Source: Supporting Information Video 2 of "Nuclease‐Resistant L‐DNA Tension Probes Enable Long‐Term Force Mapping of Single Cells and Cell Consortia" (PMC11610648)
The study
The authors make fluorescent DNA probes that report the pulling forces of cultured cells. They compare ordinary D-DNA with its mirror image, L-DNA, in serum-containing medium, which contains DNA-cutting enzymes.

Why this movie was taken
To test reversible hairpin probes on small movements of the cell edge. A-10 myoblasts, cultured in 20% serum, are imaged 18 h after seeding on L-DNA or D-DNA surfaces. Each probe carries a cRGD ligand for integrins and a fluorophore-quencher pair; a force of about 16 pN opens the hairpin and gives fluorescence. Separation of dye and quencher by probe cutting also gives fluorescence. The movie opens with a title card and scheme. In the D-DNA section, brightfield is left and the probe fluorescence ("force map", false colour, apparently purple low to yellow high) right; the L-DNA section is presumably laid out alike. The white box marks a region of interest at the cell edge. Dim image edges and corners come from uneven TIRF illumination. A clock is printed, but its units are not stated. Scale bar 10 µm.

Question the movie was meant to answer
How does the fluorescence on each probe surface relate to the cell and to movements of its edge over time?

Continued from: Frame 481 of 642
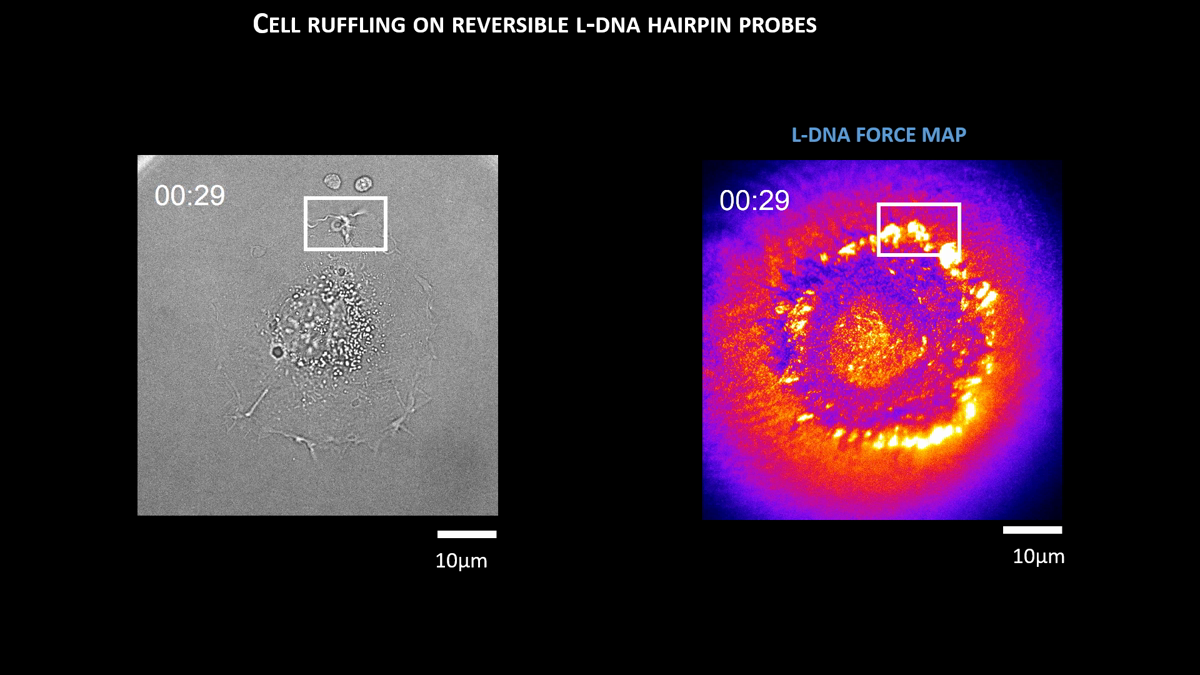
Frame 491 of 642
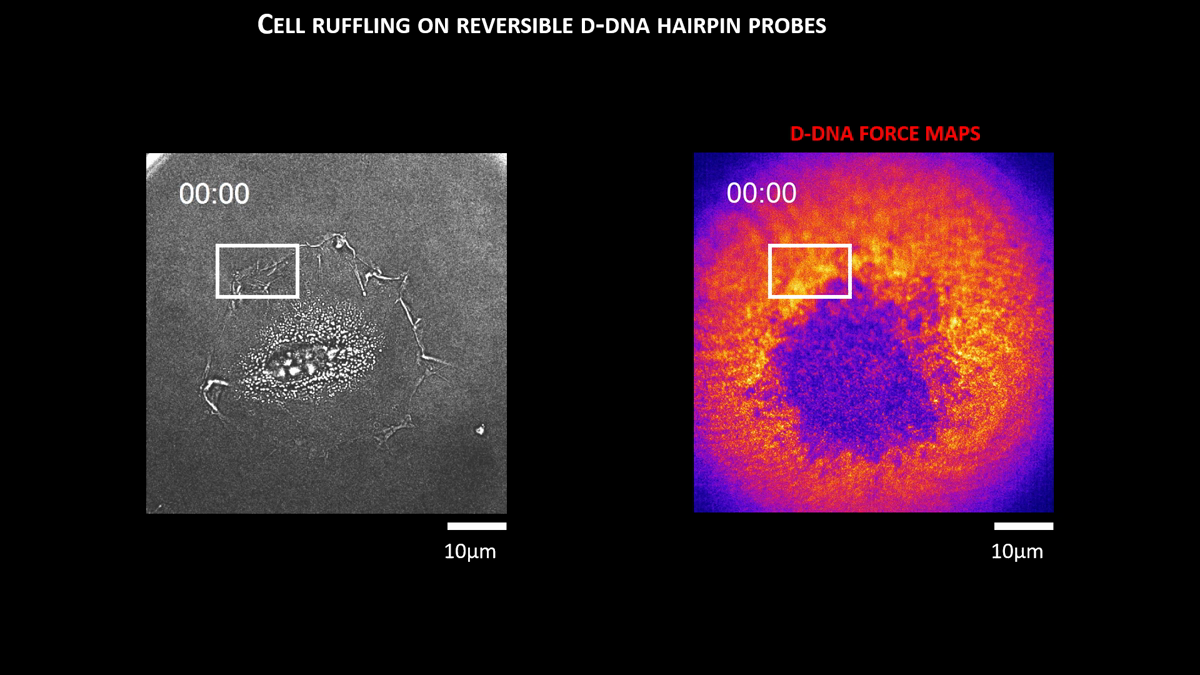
On D-DNA, a different myoblast remains spread and ruffles around much of its rim, but the probes beneath it no longer report a clear pattern of adhesion force. Thick folds run along the upper and right margins and finer folds fill the boxed edge, so its actin machinery looks active. Yet the force map lacks the compact, strongly contrasted rim patches seen on L-DNA. Faint mottled bands lie inside the upper margin, including the boxed edge, and along the left and right margins; they stand out only a little from a bright surround and could be surviving probes under integrin load or uneven cutting.

A dark area nearly 30 µm wide lies beneath the nucleus and much of the cell. Probably nuclease cutting, pulling or uptake has removed dye there, although the cell could instead shield still-quenched probes from serum nucleases. Brighter surroundings fit cut, unquenched dye retained on the surface. In the authors' companion movie of zipper probes, D-DNA outside the cell brightened steadily from 00:00 to 09:30 while L-DNA stayed dark, which favours cutting over incomplete quenching alone.

My prediction that cut-probe light would ignore the cell needs correcting: it can leave a dark imprint. The cell may still pull through adsorbed serum proteins, unseen by the probes. One time point cannot show whether this pattern follows edge movements.

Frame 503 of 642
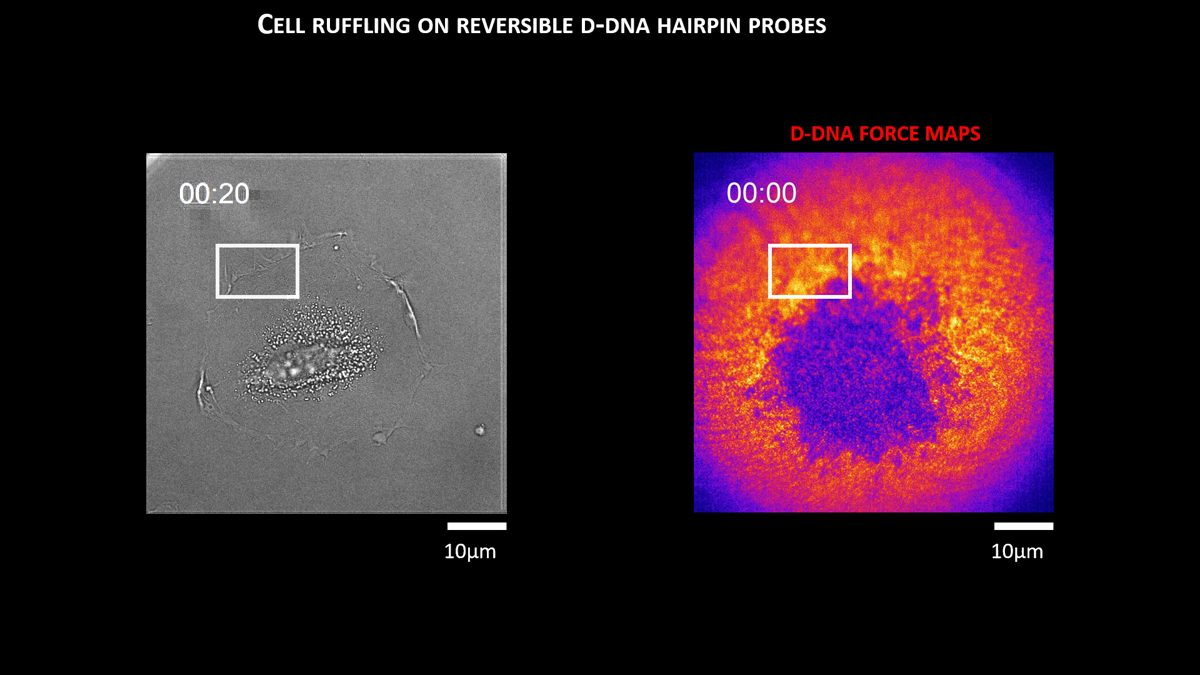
The myoblast on D-DNA keeps remodelling its edge while its rim holds almost the same outline, so losing a clear force pattern has not meant losing ruffling or attachment. The thick folds along the upper right margin rearrange by 00:10 and are largely gone by 00:20, when a straight ridge lies along the right margin. The hooked fold at the left flattens against the rim, and in the boxed edge a mesh of fine folds thins to a few strands, then becomes a fold along the margin. Probably actin assembly and retrograde flow drive this turnover, as on L-DNA, while a knob at the lower right persists and may mark a steadier attachment.

Lower brightfield contrast after 00:00 makes fold thickness unreliable. The clock also advances ten units per sampled step here, against one on L-DNA, so ruffling rates cannot be compared.

The force map stays at 00:00, leaving its response to edge movements untested.

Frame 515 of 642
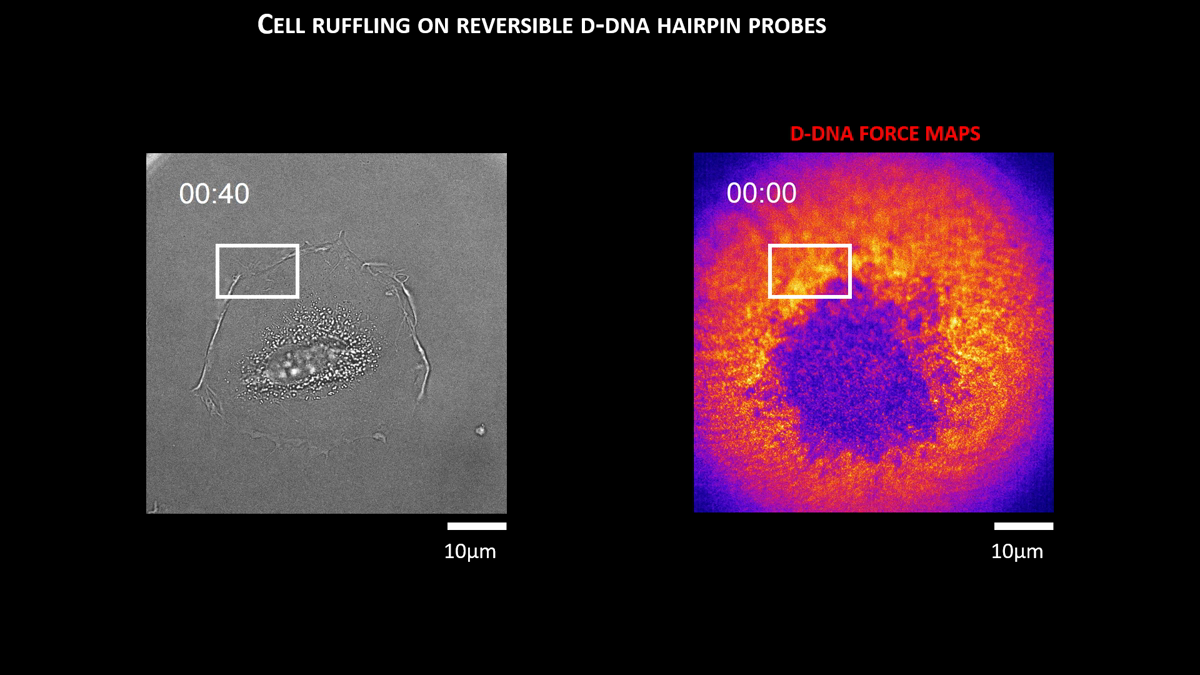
The myoblast on D-DNA keeps shifting ruffling from one stretch of its rim to another, now favouring the sides over the top. By 00:30 a thick fold arches along the upper margin into the boxed edge; by 00:40 it has thinned, while a long ridge lines the left margin and the right ridge lengthens and splits into loops. Both new ridges run between corners that barely move, and the lower-right knob stays put. Probably adhesions pin these points while actin assembly and retrograde flow gather loosely held membrane between them; a contractile actin bundle along the edge could also straighten it. The low-relief lower margin changes least.

Because the outline is stable, one spatial comparison with the held 00:00 force map is reasonable: the upper and side margins lie several micrometres outside the dark imprint, over diffuse bright probe. The ruffling edge therefore does not mark the imprint's boundary there. Whether that light changes with ruffling remains untested.

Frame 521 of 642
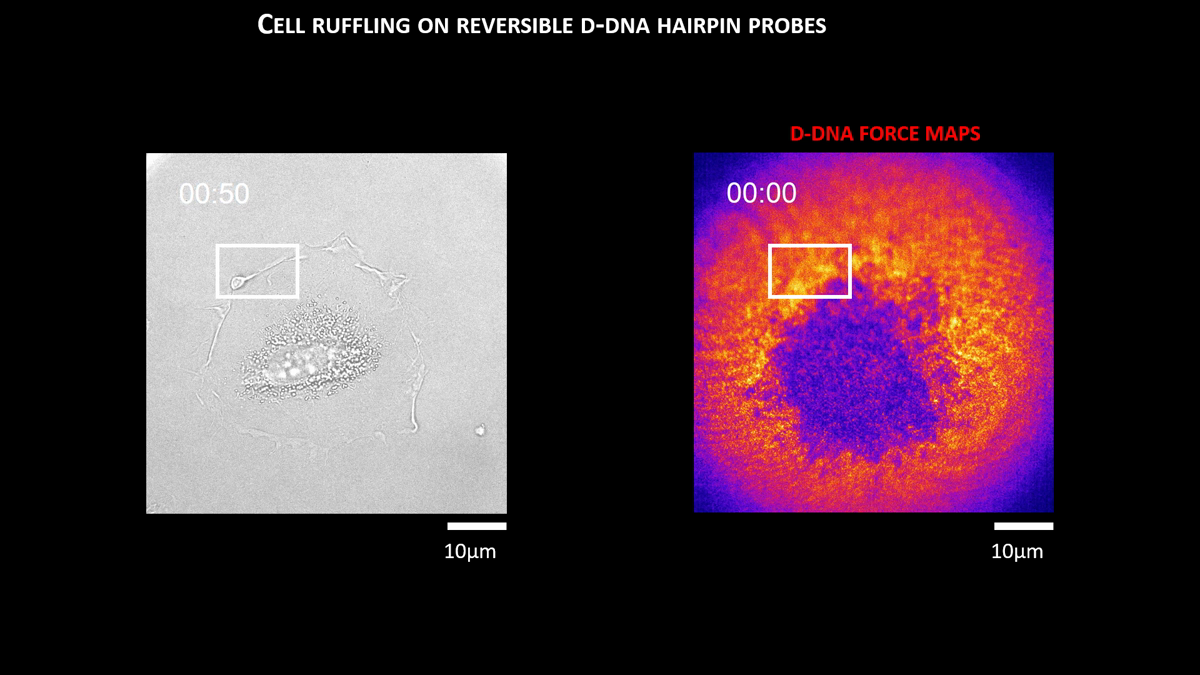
The myoblast on D-DNA is shifting its ruffling again, from the two sides back into the boxed edge, without giving up its outline. There, the spray of fine threads has given way to a curled knot with a central opening, joined to a straight fold along the margin. Meanwhile the left ridge shortens and separates from its lower corner, and the upper part of the right ridge breaks into thin strands while its lower end reaches further toward the lower-right corner.

Such quick break-up favours loosely held, folded membrane over the stable contractile bundle I suggested for these ridges, although bundles can also disassemble. The knot could be a curling ruffle or a forming macropinosome. Fine threads project outside the left rim; because the rim has not clearly drawn back, filopodia fit somewhat better than retraction fibres.

The lower-right knob persists, but the left corner is less distinct, weakening it as a fixed anchor. The force map remains at 00:00.

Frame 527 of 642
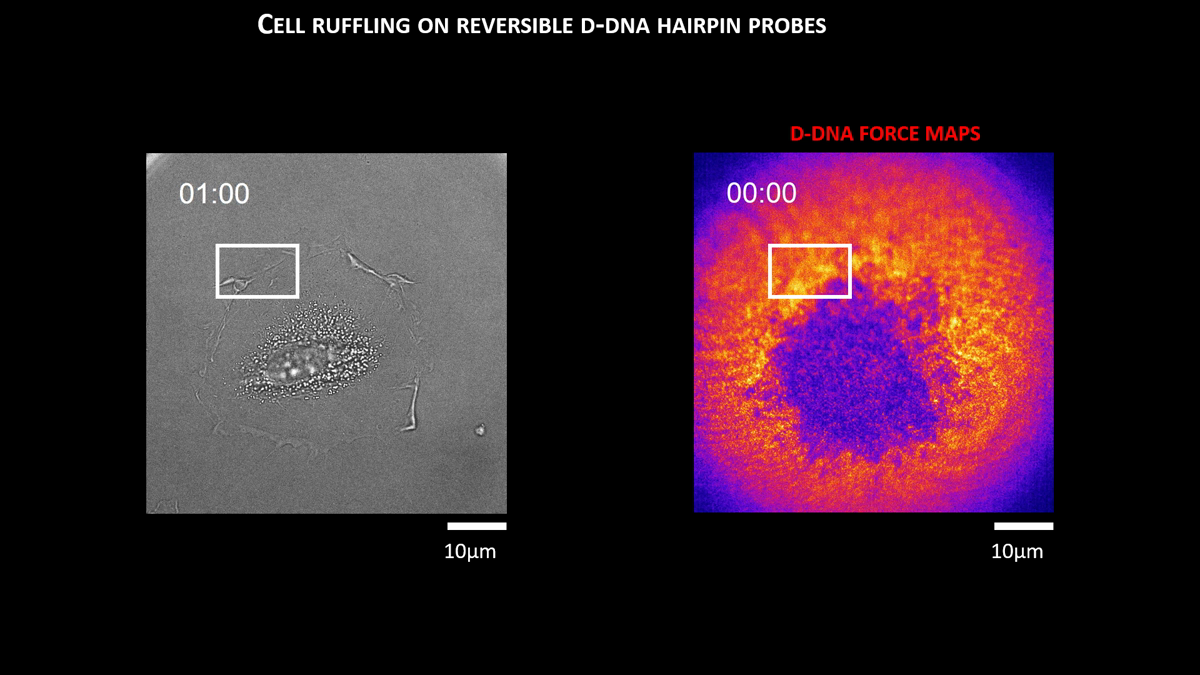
The myoblast on D-DNA keeps moving its folded membrane around a rim that stays put, now concentrating it at the upper right. There, scattered strands give way to a thick, nearly straight ridge, while the boxed margin's fold fades to a faint line and the left ridge thins into paired threads. Probably local actin assembly raises membrane at one stretch as folds relax or are drawn back at another. The lower end of the right ridge stays where it was at 00:50 and gains an angular foot along the lower margin, which suggests an attachment at that corner. The knob on the lower margin nearby, present at every time point so far, has flattened away. It was therefore probably a long-lasting fold or a temporary attachment, not a fixed anchor.

In the boxed edge, a small ring remains close to the earlier opening, now beneath a pointed fold reaching outward. Its survival slightly favours a forming macropinosome over a brief curl, but it has not moved clearly inward. Brightfield contrast changed again, so the fading of the thinnest folds is less certain.

The force map remains at 00:00, so whether probe light follows these movements is still untested.

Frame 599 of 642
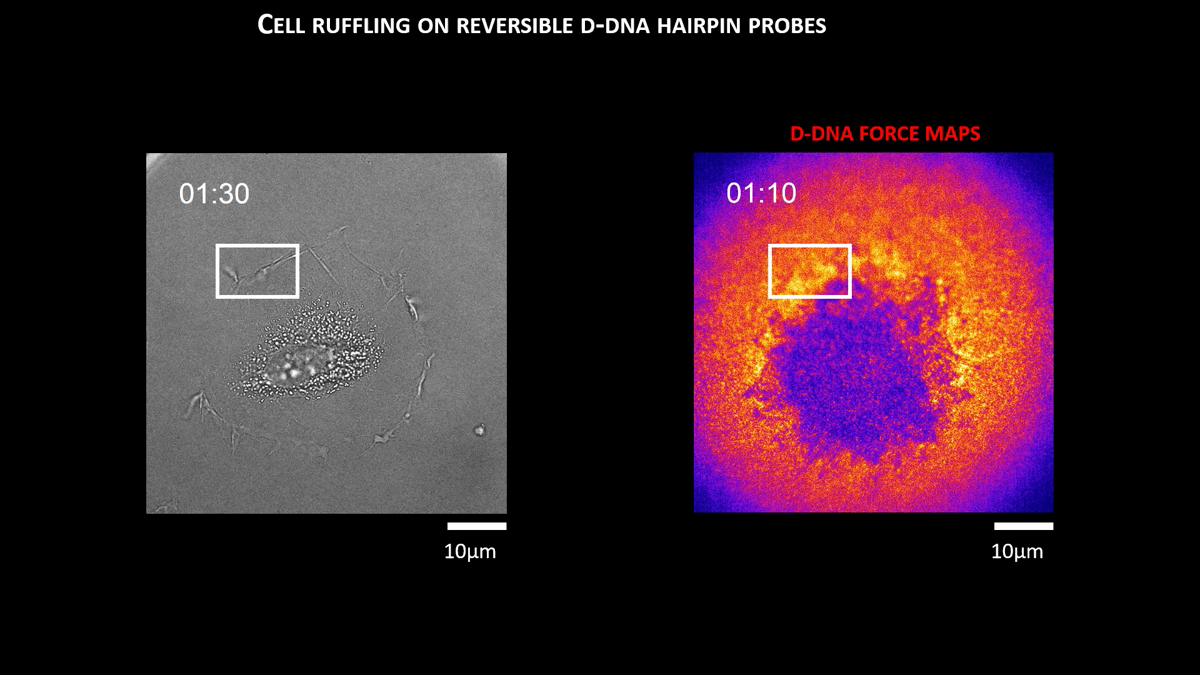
The D-DNA surface barely responds as the myoblast keeps ruffling. From 00:00 to 01:10 the dark imprint keeps its outline and nearly its size, about 550 µm², and the bright mottling through the boxed edge persists. Yet over those same clock times the brightfield folds crossed the top, sides and box. Probably most light here comes from dye already separated from its quencher, which cannot refold into darkness, while the imprint records lasting dye loss or shielded, still-quenched probe.

The clearest change is just inside the right margin, where spots and streaks brighten slowly, by about 7% on the display scale from 00:10 to 01:10 against about 3% for the surround. They could be surviving probes under integrin load, or uneven cutting and loss; the high background prevents a clear reading. The gain is gradual and does not follow the folds that came and went there. The one-step smoothing of the mottling after 00:00 may be a focus change.

The brightfield runs to 01:30, with folds rising at the lower left and spreading into thin branches at the upper right, then holds. Ruffling clearly does not need a readable probe pattern.

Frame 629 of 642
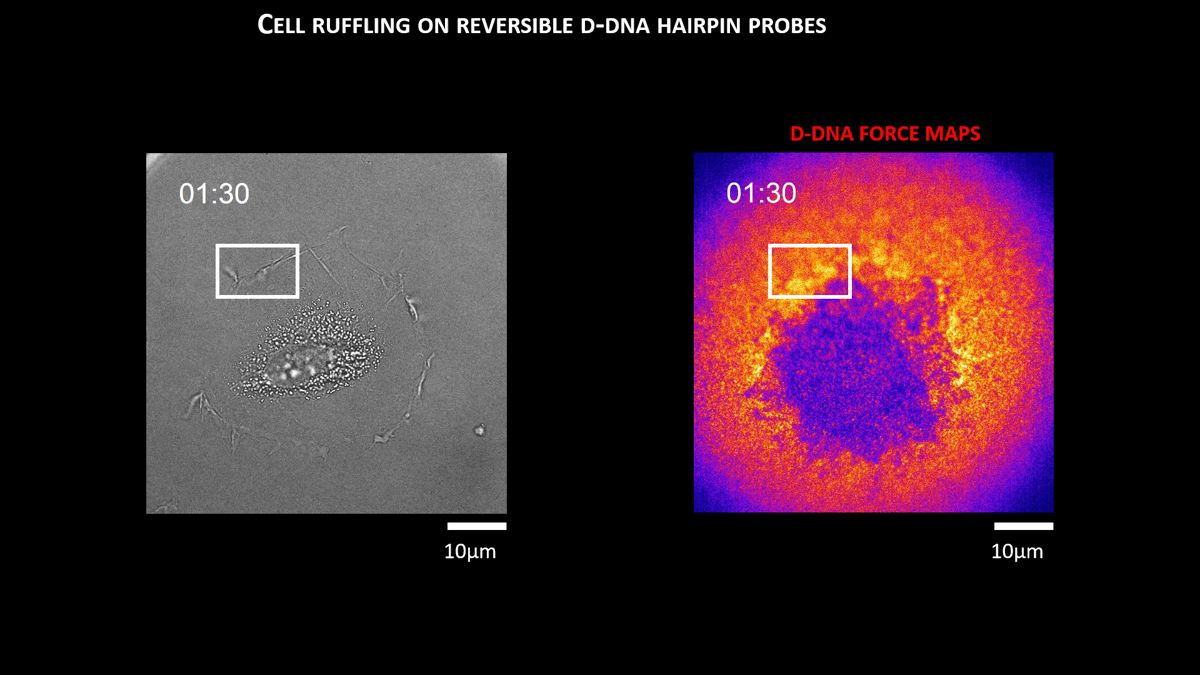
The D-DNA surface ends as it began, with light that barely answers to the myoblast's moving edge. From 01:10 to 01:30 the dark imprint keeps its ragged outline and the mottled patches in the boxed edge stay put, while over the same clock times the brightfield showed folds rising at the lower left and branching at the upper right. Freed dye that stays on the surface would behave this way, because it has no quencher to return to.

The one possible exception is the right margin, where small bright streaks look slightly sharper. Surviving probes loaded by integrins could explain them, but so could further cutting, and the gain is close to the image noise.

L-DNA gave patches confined to the rim that slowly gained or lost signal; D-DNA gives a bright surround with a nearly fixed imprint. This supports cutting on D-DNA, though with one cell per surface. Neither surface showed hairpins opening and closing with single ruffles.

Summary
Myoblast integrins bind cRGD, and actomyosin pulls through them; about 16 pN opens a probe hairpin. Actin assembly probably lifts loosely attached membrane above this grip into ruffles.

On L-DNA (00:00 to 00:29), rim folds were largely redrawn within about one clock unit and kept returning in the boxed edge, while the footprint held. Open-probe patches lined much of the rim and changed far more slowly. They brightened on all sides, fastest in the first few units, and their total area grew by roughly half while light outside the cell stayed constant. Single patches also came and went: one at the left rim appeared by 00:02 and was gone by about 00:12, two inner spots faded along the lower margin, and a new patch formed at the lower left after 00:24. Adhesions are probably built, loaded and released beneath faster membrane turnover.

On D-DNA (00:00 to 01:30), another myoblast also moved its ruffling around a stable outline. Its probe surface showed a bright, mottled surround, faint rim bands and a nearly fixed dark imprint, with only slow brightening inside the right margin. Nuclease cutting probably left dye unable to refold into darkness.

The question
The movie answers this partly. On L-DNA, the brightest patches follow the cell rim and include the boxed ruffling site, where both ruffling and probe light increased over the sequence, but their step-by-step changes do not match individual ruffles (frames 95 to 271 for brightfield, 283 to 453 for force). On D-DNA, light extends well beyond the cell and scarcely changes as the edge ruffles (frames 491 to 545 for brightfield, 559 to 607 for force). L-DNA therefore gives the more readable adhesion pattern. Local dimming on L-DNA fits hairpins closing, because neighbours brightened and the surround did not bleach, but local probe removal would look the same. One cell per surface, panels played in turn, and tenfold different clock steps limit the comparison; the clock is probably in hours and minutes. Cutting was not measured directly here. In the authors' companion zipper-probe movie, however, the D-DNA field outside the cell brightened steadily from 00:00 to 09:30 while L-DNA stayed dark.

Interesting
First, the L-DNA cell ruffled persistently at the boxed edge facing two round bodies, with small rings lasting from about 00:20 to 00:28 without moving inward. Strands toward the bodies were thickest before ruffling peaked, so contact may have started local Rac activity and macropinocytosis without sustaining it; confidence is low. Removing or adding such bodies, with a Rac sensor and fluorescent dextran, would test this.

Second, both surfaces are darker beneath part of the cell, and the D-DNA imprint, nearly 30 µm wide, stops several micrometres short of the upper and side margins. Cells may remove dye by pulling or uptake, or shield quenched probes from nucleases. The pattern is clear, its cause uncertain. A second, unquenched dye on the surface anchor, uptake inhibitors and cell-free serum controls could separate these.

Third, a granular disc glows roughly under the nucleus on L-DNA but not in the D-DNA cell. It could be weak adhesions, autofluorescence or internalized probe, which has been seen with three-stranded hairpin probes in HeLa cells (PMC10360067); confidence is low. Unlabelled surfaces, myosin inhibition and a locking strand that marks open hairpins would distinguish them.

